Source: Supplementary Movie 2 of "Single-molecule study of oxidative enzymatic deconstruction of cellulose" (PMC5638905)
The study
The authors use real-time atomic force microscopy (AFM) in liquid to watch single purified enzymes on cellulose nanocrystals (made from filter paper by acid hydrolysis) fixed on graphite. They compare oxidative enzymes (LPMOs, from Neurospora crassa) with a hydrolytic cellulase, CBH I, from Trichoderma reesei.

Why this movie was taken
It is the reference recording with CBH I acting alone, without LPMO, and also serves to test the imaging set-up. There are no cells and no fluorescent markers; this is a single-panel grey-scale AFM image, in which brighter presumably means higher (no height scale is printed). The rod is a cellulose nanocrystal (on average about 127 nm long and 17 nm wide); CBH I on graphite measures about 2.8 nm high. The stated conditions are CBH I at 8 µg/ml, pH 5 acetate buffer with ascorbic acid, 25 °C. Frames are about 2 s apart, 0 to 1 min 18 s on the printed clock. Scale bar 20 nm. The paper's AFM movies were drift-corrected.

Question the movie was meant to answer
How do individual CBH I molecules behave on a cellulose nanocrystal over time, and on which of its surfaces?

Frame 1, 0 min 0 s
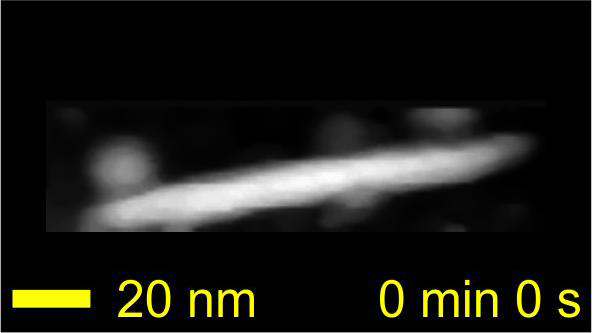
A cellulose nanocrystal, a bundle of parallel glucan chains, lies on graphite in a solution of CBH I and is about to be probed one enzyme at a time. From other work, CBH I has a small cellulose-binding module that prefers the crystal's hydrophobic faces, joined by a flexible linker to a catalytic domain with a tunnel-shaped active site. The tunnel threads one chain from its reducing end, cuts off cellobiose and slides on, at several nanometres per second in earlier AFM studies. Ascorbic acid would serve as an LPMO's electron donor, but no LPMO is present, so this run shows what the hydrolase does alone.

At the start the crystal is one continuous rod, about 115 nm long, with tapering ends and no obvious gap. A rounded body sits against its flank near one end, and lower ones lie beside its middle and near the other end. These are probably CBH I molecules, although the roughly 17 nm width of the largest must be inflated by the AFM tip. One frame cannot distinguish enzymes bound to the crystal from those resting on graphite, or from cellulose fragments. No enzyme stands out along the crest, and the reducing end cannot be identified. Sustained travel along the crystal axis would be the evidence for processive action.

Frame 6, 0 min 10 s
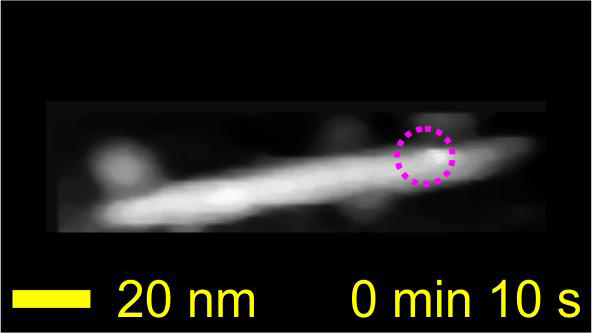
A CBH I molecule has probably just landed on the crystal. A small bump appears at the crystal's edge at 8 s, about 25 nm from the thinner end. By 10 s it is a compact, high spot slightly nearer the crest, which the authors circle. Its position along the axis hardly changes between those two scans, so this is binding without visible processive travel so far. Probably the cellulose-binding module has docked, and the catalytic domain may not yet have threaded a chain; a pause after threading would look the same. Which crystal face it occupies is not resolved.

A similar bump nearer the same end, seen only at 2 s, may be a molecule that bound and left within one scan, or a scan irregularity.

The bodies beside the crystal stay put, so they are probably stuck to graphite or not moving processively. The crystal keeps its length; its duller body at 10 s need not mean thinning, since grey levels may be rescaled.

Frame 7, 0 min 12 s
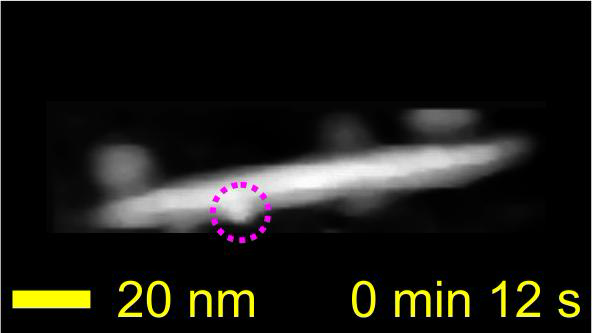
The first CBH I molecule has probably let go of the crystal, and another has bound elsewhere. The high spot near the thinner end is gone at 12 s, leaving no visible notch or break. A compact body now protrudes from the opposite flank, roughly 50 nm away along the crystal axis, where the authors place their circle.

If this were one molecule, it would have averaged about 25 nm/s and crossed the crystal as well, well above the several nanometres per second reported for processive CBH I. Separate molecules, or release and rebinding through solution, fit better. The crest was already high beside the new site at 10 s, so a bound molecule might instead have shifted sideways there.

The first stay therefore lasted only a few seconds without clear axial travel, which suggests binding without productive threading, though a short cut would be invisible here. The new molecule's position at the flank does not identify the crystal face. The crystal keeps its length.

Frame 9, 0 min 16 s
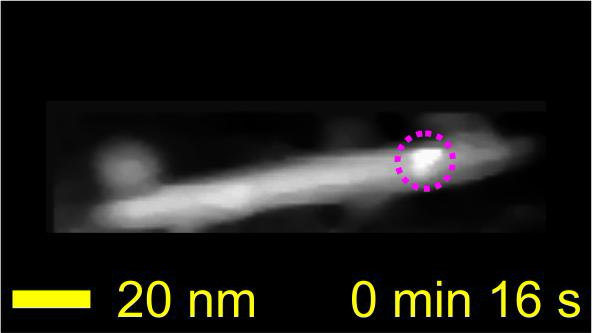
The second CBH I molecule has probably let go after about one more scan, and a molecule now sits near the thinner end again. At 14 s the second molecule lies about 3 nm further in from the flank, with almost no axial change, so it probably shifted or pivoted sideways, as a molecule tethered by its binding module could; tip pushing could do the same. By 16 s the new spot, the highest point on the crystal, lies about 48 nm away.

One molecule would need roughly 24 nm/s, and to have reversed the earlier apparent jump. CBH I threads chains in one direction, and chains run parallel in native cellulose, so release and rebinding fits far better.

The new site, about 27 nm from the thinner end, nearly matches the first. That may mark a favoured patch or defect, but two visits could be chance. The thinner end looks broader, perhaps because the neighbouring body has shifted against it. No shortening or break is visible.

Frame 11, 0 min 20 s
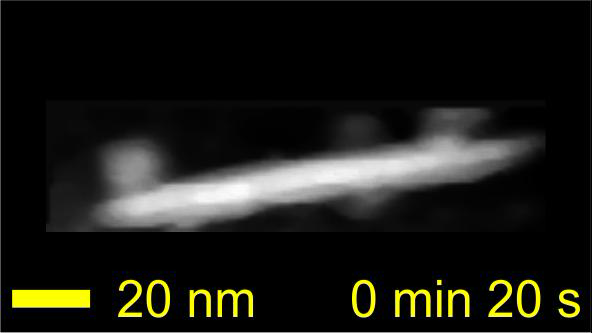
The third CBH I molecule has probably let go as well, after staying near the thinner end for two scans, so its stay lasted roughly 2 to 6 s. Between 16 and 18 s the compact high spot shifts by only about 1 to 2 nm. That is too small, beside its change in shape and the scan error, to count as processive travel, and several nanometres per second would have carried it farther. By 20 s it is gone from the crest, leaving no notch or shortening. This again suggests reversible docking without sustained threading, although removing a few cellobiose units would be invisible.

One alternative is a sideways move of about 7 nm onto the flank, where a shoulder now joins the crystal to the neighbouring body. That shoulder was partly visible at 18 s, so the body itself may account for it.

The broadening at 16 s reverses by 18 s, so it was transient contact or a scan disturbance. The crystal's brighter look probably reflects grey rescaling, not thickening.

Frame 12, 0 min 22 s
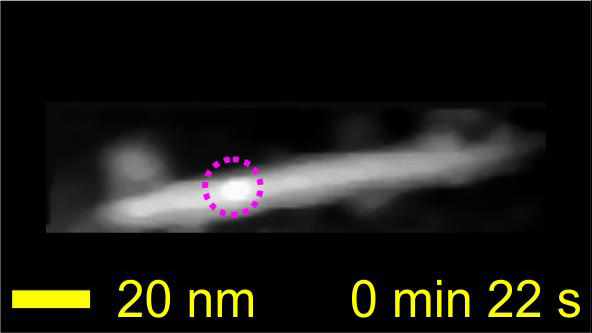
Another CBH I molecule has probably docked, this time on the crest of the crystal, about 35 nm from the thicker end. It appears within one scan as a compact peak, roughly 8 nm across, with no trail leading to it. That stretch was already the highest at 20 s, but broad and flat, so the molecule may have been arriving then, or the crystal may simply be taller there.

The peak lies more than 50 nm from the third molecule's site, with nothing travelling between, so a fresh landing from solution fits better than sliding. It is within several nanometres, along the axis, of where the second molecule bound, but now on the crest. Binding may therefore favour two regions, though visits are few. Being on top is not proof that this is a hydrophobic face.

The shoulder near the thinner end persists, leaving open whether it contains the third molecule. The crystal's duller body probably reflects grey rescaling, as its length and continuity are unchanged.

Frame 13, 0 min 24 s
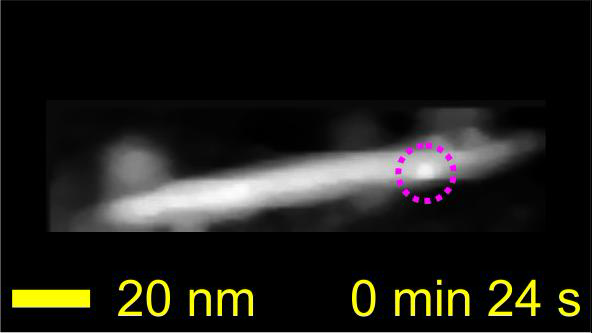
The fourth CBH I molecule has probably left the crest after about one scan, while another is now docked near the thinner end. The compact peak by the thicker end is gone at 24 s. The broad high stretch seen there at 20 s remains, making it likelier that the crystal is simply taller there. The new spot is about 5 nm across and lies about 49 nm away. One molecule would need roughly 25 nm/s to cover that distance, so release and separate binding again fits better than processive sliding.

At about 30 nm from the thinner end, this is the third visit within roughly 5 nm, strengthening the case for a favoured patch or defect. The shoulder alongside has shrunk, so a molecule waiting there could instead have moved about 10 nm onto the crystal.

The spot and adjacent crystal edge end abruptly in a straight line, perhaps a scan disturbance or molecular movement during imaging, so a cut is not established. The crystal remains continuous and unshortened.

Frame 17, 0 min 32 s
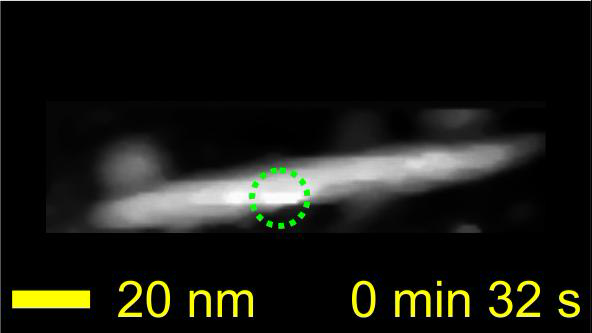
CBH I still visits the crystal in brief stays, with no sign yet of processive travel. By 26 s the fifth molecule has left the crest near the thinner end, but a low rise now joins the flank beside its site, so it may have slipped about 5 nm sideways rather than let go. At 28 s a low bump lies on that flank about 10 nm nearer the thicker end, and at 30 s a molecule is back on the crest, within about 3 nm of the 24 s site. This fourth visit strengthens the case for a favoured patch, though the same molecule could have waited on the flank and returned.

By 32 s that peak has dropped to a low rise, and a higher spot lies on the opposite flank, about 39 nm away. One molecule would need about 20 nm/s, so a separate arrival fits better, and the authors mark it with a different circle. Its flat, streak-like shape, with a second high patch on the same scan line, suggests the molecule moved during imaging or the tip disturbed it.

The shoulder beside the thinner end has gone, so its material was loosely held. The crystal remains continuous, with no clear shortening.

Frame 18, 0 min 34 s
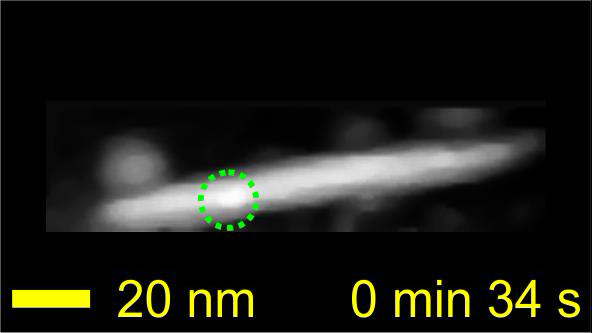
The CBH I molecule on the flank has either moved about 13 nm toward the thicker end and up onto the crest, or left while another stayed there. At 34 s the flat streak is gone, and a single compact peak sits about 35 nm from the thicker end. The authors keep their second kind of circle on it, so they evidently link the two positions as one moving molecule. The step averages 6 to 7 nm/s, the first here to fall within the processive range (3 to 7 nm/s in high-speed AFM, cited in PMC8390518). But it also moves 2 to 3 nm sideways, and the second high patch at 32 s already lay within about 2 nm of the new site, so sliding is not established. One molecule hopping between two sites during that scan, or two molecules, would fit as well. Sustained travel in the same direction would favour processive action.

The new site nearly matches the crest position visited at 22 s, strengthening the case for a second favoured region, although the crystal is taller there. The rise left near the thinner end has flattened, so that molecule has probably gone. The crystal remains continuous and unshortened.

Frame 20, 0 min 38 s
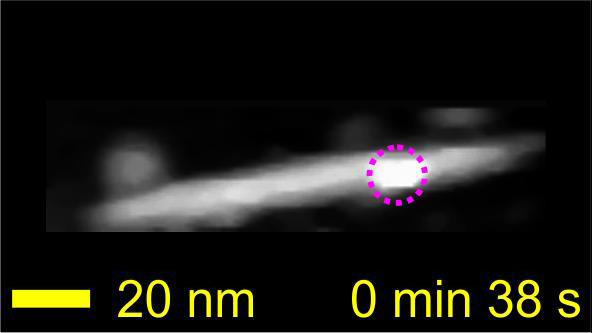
The step toward the thicker end did not continue, which weakens the case that CBH I was processing there. At 36 s the molecule stays within about 1 nm along the axis and sits 1 to 2 nm closer to the flank. By 38 s its peak is gone, probably through release, although a low shoulder on the nearby flank could hold it.

Another CBH I has probably docked about 37 nm from the thinner end, roughly 42 nm away, too far for one molecule to slide at the reported speeds. A faint spot at 36 s lay about 7 nm nearer the thicker end. If it was the same molecule, it moved at about 3.5 nm/s, but it was far smaller, and travel toward the thinner end opposes the earlier step. Threading would allow only one direction, so both cannot be processive.

The new body, about 10 by 7 nm, stands unusually high, perhaps a different orientation or more than one molecule. The crystal remains continuous and unshortened.

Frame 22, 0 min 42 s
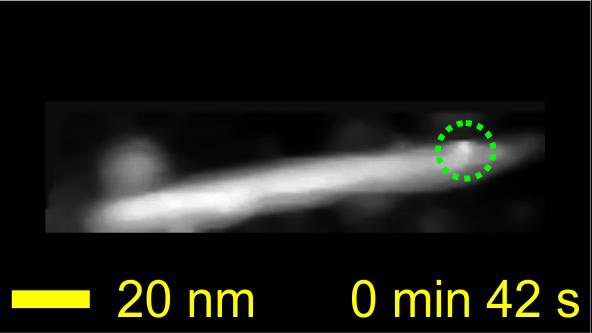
The tall CBH I body held its place for two scans and has then probably let go, while a smaller one now sits nearer the thinner end. Between 38 and 40 s it moves only 1 to 2 nm, partly sideways, and shrinks slightly, so it was probably docked rather than processing, perhaps pivoting on its binding module. By 42 s it is gone after about 2 to 6 s. It leaves no notch, but the crest from its site toward the new spot stands roughly a tenth lower, relative to the crystal's middle, than in earlier scans. Material could have been lost there, though one scan cannot exclude a levelling error.

The new spot, about 21 nm from the thinner end, lies roughly 17 nm farther along. One molecule would need about 8 to 9 nm/s, not far above processive speeds, and the faint 36 s spot would fit the same direction. But the steps are uneven, the move also crosses to the other flank, and the body is much smaller. The authors mark it with a different circle, so separate binding fits better.

The low body beside the new spot has faded, so its molecule might have moved onto the crystal. The crystal's overall brightening probably reflects grey rescaling once the tall body left.

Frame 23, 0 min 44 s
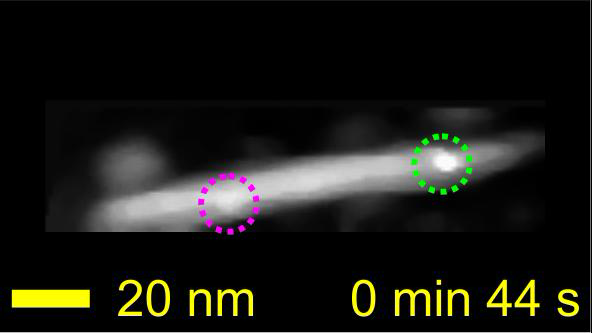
Two CBH I molecules now probably occupy the crystal at once, one at each favoured region. The molecule near the thinner end has either moved about 5 nm along the axis toward the thicker end, while crossing 2 to 3 nm toward the crest, or been replaced. At about 2.6 nm/s, the axial step suits processive action, and the authors keep the same circle on it. But the body is now larger and taller, and its site, about 26 nm from the thinner end, lies in the patch visited repeatedly, so docking there, a pivot or a fresh arrival would fit too. More steps in this direction would favour processing.

The second molecule forms a modest rise about 36 nm from the thicker end. A faint high point already lay there at 42 s, so it may have arrived earlier, or the crystal may contribute.

The low body beside the thinner end is visible again, weakening my suggestion that its molecule had moved onto the crystal.

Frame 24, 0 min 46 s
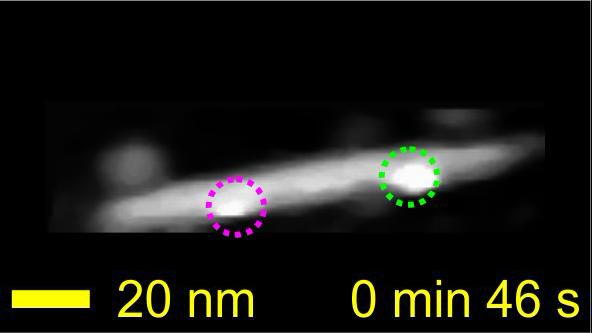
The CBH I molecule near the thinner end may now be processing: its body sits about 8 to 9 nm farther toward the thicker end, making two successive steps in the same direction. Together they cover roughly 13 to 14 nm in 4 s, or about 3.5 nm/s, within the reported processive range, and the authors keep the same circle on it, evidently linking three scans as one moving molecule. But the body has also drifted steadily sideways, from one flank at 42 s to the crest at 44 s and onto the opposite flank now, about 6 nm in all. An enzyme holding one glucan chain should keep parallel to the crystal axis, so this crossing counts against a single processive run. The body has also grown to about 13 by 8 nm. Its new site nearly matches where the tall body docked at 38 to 40 s, on the same flank, so a fresh arrival, or two molecules together, remains possible. Another step along the axis without sideways drift would favour processing.

The second molecule is now clearly a bound body rather than a feature of the crystal. It stands taller and 2 to 3 nm nearer the flank with almost no axial change, which suggests docking or pivoting. Its abruptly straight outer edge may mean it moved during the scan. The crystal remains continuous and unshortened.

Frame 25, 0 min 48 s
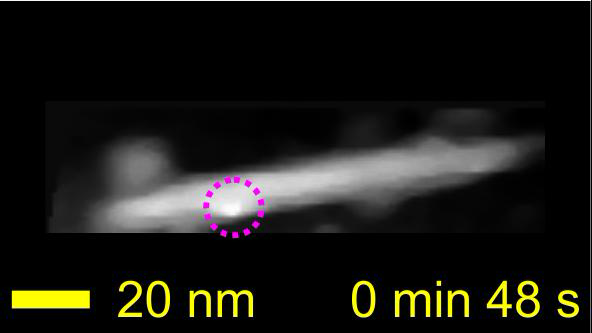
The possible processive run near the thinner end has stopped after two steps, because that CBH I molecule has probably let go. Its large body is gone at 48 s, leaving no gap. If it was one molecule throughout, it stayed about 4 to 8 s, so the case for processing remains unproven. The bare crest it leaves, over the stretch it appeared to cover, again stands about a tenth lower relative to the crystal's middle than before 38 s. The lowering was already present at 42 s, so this apparent run cannot have caused all of it; earlier cutting, a disturbed surface layer or image levelling remain possible.

Two low bumps now join the crystal's flanks nearby, so release is not the only reading. One lies about 10 nm closer to the thicker end, and a molecule stepping there would average about 5 nm/s in the same direction. But this is the low body that has lain beside the crystal's middle since the start, so it is probably not the runner. The other, on the opposite flank, adjoins a body that was also present earlier.

The second molecule stays within about 1 nm, now for a third scan, though its peak is smaller. It is holding on without visible travel, so it may be docked, or threaded but stalled. The crystal remains continuous and unshortened.

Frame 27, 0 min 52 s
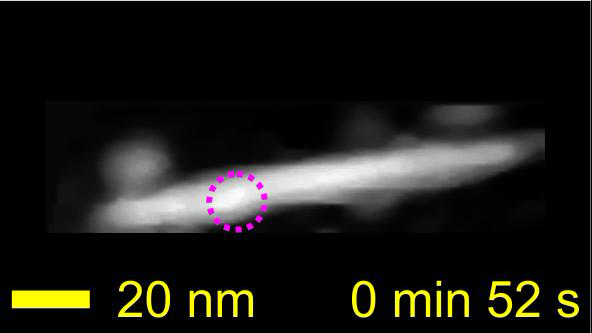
The second CBH I molecule is still held at the favoured region near the thicker end, or has just left it by 52 s. At 50 s its body broadens and shifts 2 to 3 nm from the flank toward the crest, with only about 1 nm of axial change, so it probably pivoted or re-docked sideways. By 52 s only a low, elongated rise remains within about 1 nm along the axis. The authors still circle it, but this may be the naturally tall crystal beneath.

Counting from 44 s, the stay lasted at least 6 s, longer than most here. At several nanometres per second it should have moved tens of nanometres, so it was probably docked without productive threading, or threaded but stalled.

The low bump on the same flank toward the thinner end stays put, weakening the idea that the earlier runner had stepped there. The opposite bump shrinks, leaving a trace too faint to follow. The crystal remains continuous and unshortened.

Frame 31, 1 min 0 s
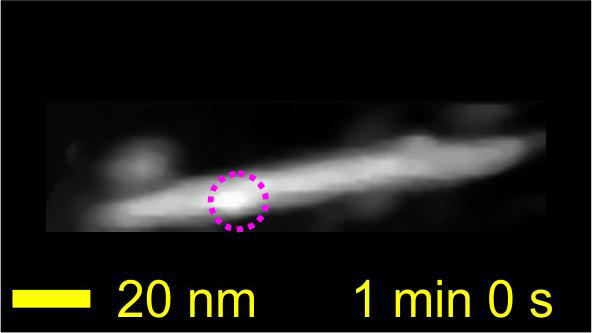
CBH I keeps using the favoured region near the thicker end, but nothing shows it moving along the crystal. At 54 s the low rise becomes a compact peak again, within about 1 nm along the axis. The molecule had therefore probably not left at 52 s, and if it was the same one throughout, it stayed at least 10 s. By 56 s only a broad high stretch remains, so it has probably let go. At 58 s a taller peak reappears almost exactly there, and it holds through 60 s with about 1 nm of shift. This is probably a new or returning CBH I docking at a defect or accessible chain end, though a threaded, stalled molecule would look similar. The peak's disappearance and return argue against a fixed crystal feature.

At 60 s a small bump on the flank about 30 nm from the thinner end may be another arrival at the other favoured patch. The thinner end also looks broader, so a scan disturbance is possible. A shoulder near the thicker end appears only at 54 s. The crystal remains continuous and unshortened.

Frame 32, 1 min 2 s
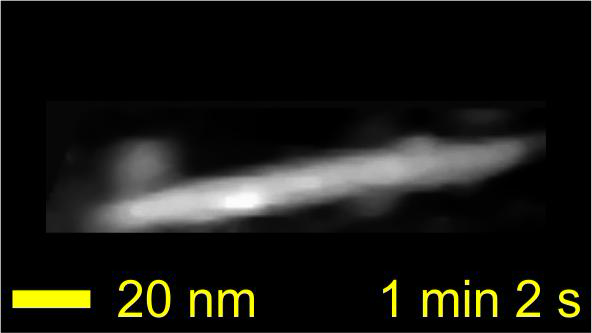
The CBH I molecule near the thicker end holds on for a third scan, so its stay is now at least about 4 s, but it still shows no convincing travel. Its peak lies about 2 to 3 nm closer to the thinner end and about 1 nm nearer the flank, a step averaging little over 1 nm/s. That is slow for processive CBH I and small enough for a pivot, re-docking or scan error to explain it. It also runs opposite to the possible run at 42 to 46 s, so both cannot be processive. The peak has become flatter and elongated along the scan direction, perhaps because the molecule moved during imaging, and the authors no longer circle it.

The small flank bump near the thinner end persists while the broadening there reverses, so a loosely bound CBH I is now more plausible than a scan disturbance alone. The low body on the opposite flank joins the crystal more clearly, but there is no distinct new arrival. The crystal remains continuous and unshortened.

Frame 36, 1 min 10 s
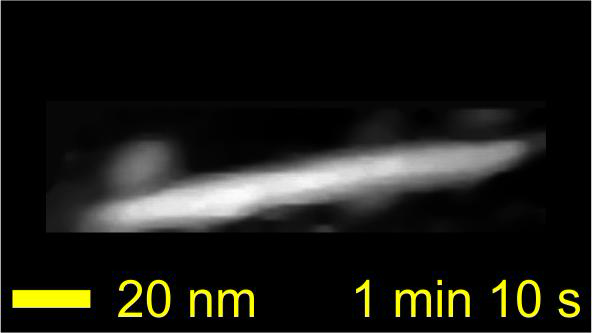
Both visible CBH I molecules have probably let go, leaving the crystal without a distinct bound enzyme for several scans. The peak near the thicker end is gone by 64 s, so that molecule stayed about 4 to 8 s. The one on the flank near the thinner end holds within about 1 nm along the axis until 64 s, when its outer edge is abruptly straight, as if it moved during the scan, and is gone by 66 s. It too stayed about 4 to 8 s without travel, as expected for docking without productive threading.

The emptier crystal now shows that the lowering near the thinner end is lasting. The crest drops about 35 nm from that end, near where the bodies sat at 38 and 46 s, and beyond the drop it stands roughly a tenth lower, relative to the middle, than before 38 s. The thicker end shows no matching fall since about 20 s, and the thinner end has not receded. CBH I may therefore have stripped a surface layer there, but a dislodged layer, a changed AFM tip or the image correction could give the same result.

The low body on the opposite flank extends outward at 66 s, then retracts, so it is probably loosely held. A sharp shoulder near the thicker end at 70 s may be an arrival or a scan disturbance. The crystal remains continuous and unshortened.

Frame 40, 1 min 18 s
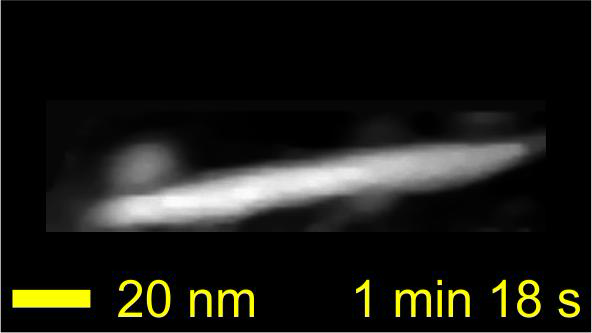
CBH I makes one more brief visit to the favoured region near the thicker end. At 72 s a compact peak stands about 35 nm from that end, close to the shoulder seen at 70 s, so that shoulder was more likely an arrival than a scan disturbance. By 74 s the peak is gone, probably through release, although a raised opposite flank could hold a shifted molecule.

Another CBH I may be working inward from the thinner end. A bump lies about 10 nm from that end at 72 s, 15 nm at 74 s and 21 nm at 76 s. That averages roughly 2 to 3 nm/s, in the same direction as the possible runs at 32 to 34 s and 42 to 46 s. But it starts on the flank beside a loosely held body, and by 76 s it is a faint band across most of the crystal's width with an abruptly straight edge, which suggests disturbance rather than one molecule following a chain. It is gone by 78 s, and the authors circle none of these positions.

The crystal ends continuous and about 115 nm long, with its crest toward the thinner end still lower than at the start. Over 78 s, CBH I mostly docked briefly at recurring sites. Processive cutting remains possible but unproven, and the faces it used remain unresolved.

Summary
CBH I docks on cellulose through its binding module. From other work, its catalytic tunnel then threads a chain from the reducing end and slides along, releasing cellobiose. In this movie, single molecules, seen as compact high spots, mostly bound and left again within seconds. Early visits alternated between a patch 25–30 nm from the thinner end (8–10, 16–18, 24 and 30 s) and a region about 35 nm from the thicker end (12–14, 22 and 34–36 s). One spot may have moved about 13 nm toward the thicker end between 32 and 34 s. A tall body docked at 38–40 s. Two molecules probably shared the crystal from 44 s. One apparently moved about 14 nm inward between 42 and 46 s, while the other held the thicker-end region until about 54 s, perhaps 10 s in all. Further visits came at 58–62 and 72 s, and a weaker possible inward run at 72–76 s. The crystal was largely free of distinct molecules from 66 to 68 s and at 78 s. It ended continuous and about 115 nm long, so no gross degradation was visible, but from about 42 s the crest toward the thinner end stood roughly a tenth lower, relative to the middle, than before.

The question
The movie answers the question partly. It shows clearly that molecules probably identifiable as CBH I come and go, usually within one to a few scans, and return to similar sites (22, 34, 50, 58 and 72 s near the thicker end; 10, 16, 24 and 30 s near the thinner end). This resembles fluorescence tracking, where most molecules bound without moving and about 10% ran, at about 3 nm/s (PMC8390518). Processive movement is only suggested here. The authors' second kind of circle links 32–34 and 42–46 s as moving molecules, but separate arrivals or tip disturbance could give the same steps at 2 s per frame, and the 42–46 s body also crossed from one flank to the other. Most visits appear as peaks at or near the crest, the upper surface (10, 16, 22, 30, 44 and 50 s), and fewer as bodies protruding from a flank (12 and 60–64 s). Low flank binding is harder to see, and the image does not identify crystal faces. Cutting itself is not seen.

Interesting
1. CBH I returned to two regions. These may be defects or exposed chain ends, though the crystal is naturally taller near the thicker end. Confidence is moderate. Mapping many landings on bare crystals imaged beforehand, against random landing, would test this.

2. Most stays lasted seconds without clear axial travel, suggesting docking without threading or stalled threading. Confidence is moderate for the short stays and low for the cause. Reported stays vary widely: entirely static molecules averaged about 90 s in one study (PMC8390518), while about 85% stayed under 15 s in another, where an active-site mutant bound for similar times (PMC6969433). Stay length alone therefore cannot reveal threading. Comparing axial travel of wild type and inactive mutant, at faster scan rates and varied tip force, would separate docking from stalling and tip-induced release.

3. All three possible runs (32–34, 42–46 and 72–76 s) headed from the thinner toward the thicker end, at about 2–7 nm/s. If CBH I was processing, the reducing ends lie at the thinner end. Confidence is low, because each run also shifted sideways and there were small opposite shifts at 36–38 and 62 s. Labelling reducing ends and tracking many molecules with subsecond scans would test it.

4. The lasting drop in crest height near the thinner end, first seen around the tall body's departure, may mean that CBH I removed a surface layer. Confidence is low, because display rescaling, drift correction or a changed tip could contribute. Calibrated heights from raw scans, with an enzyme-free control, would decide it.

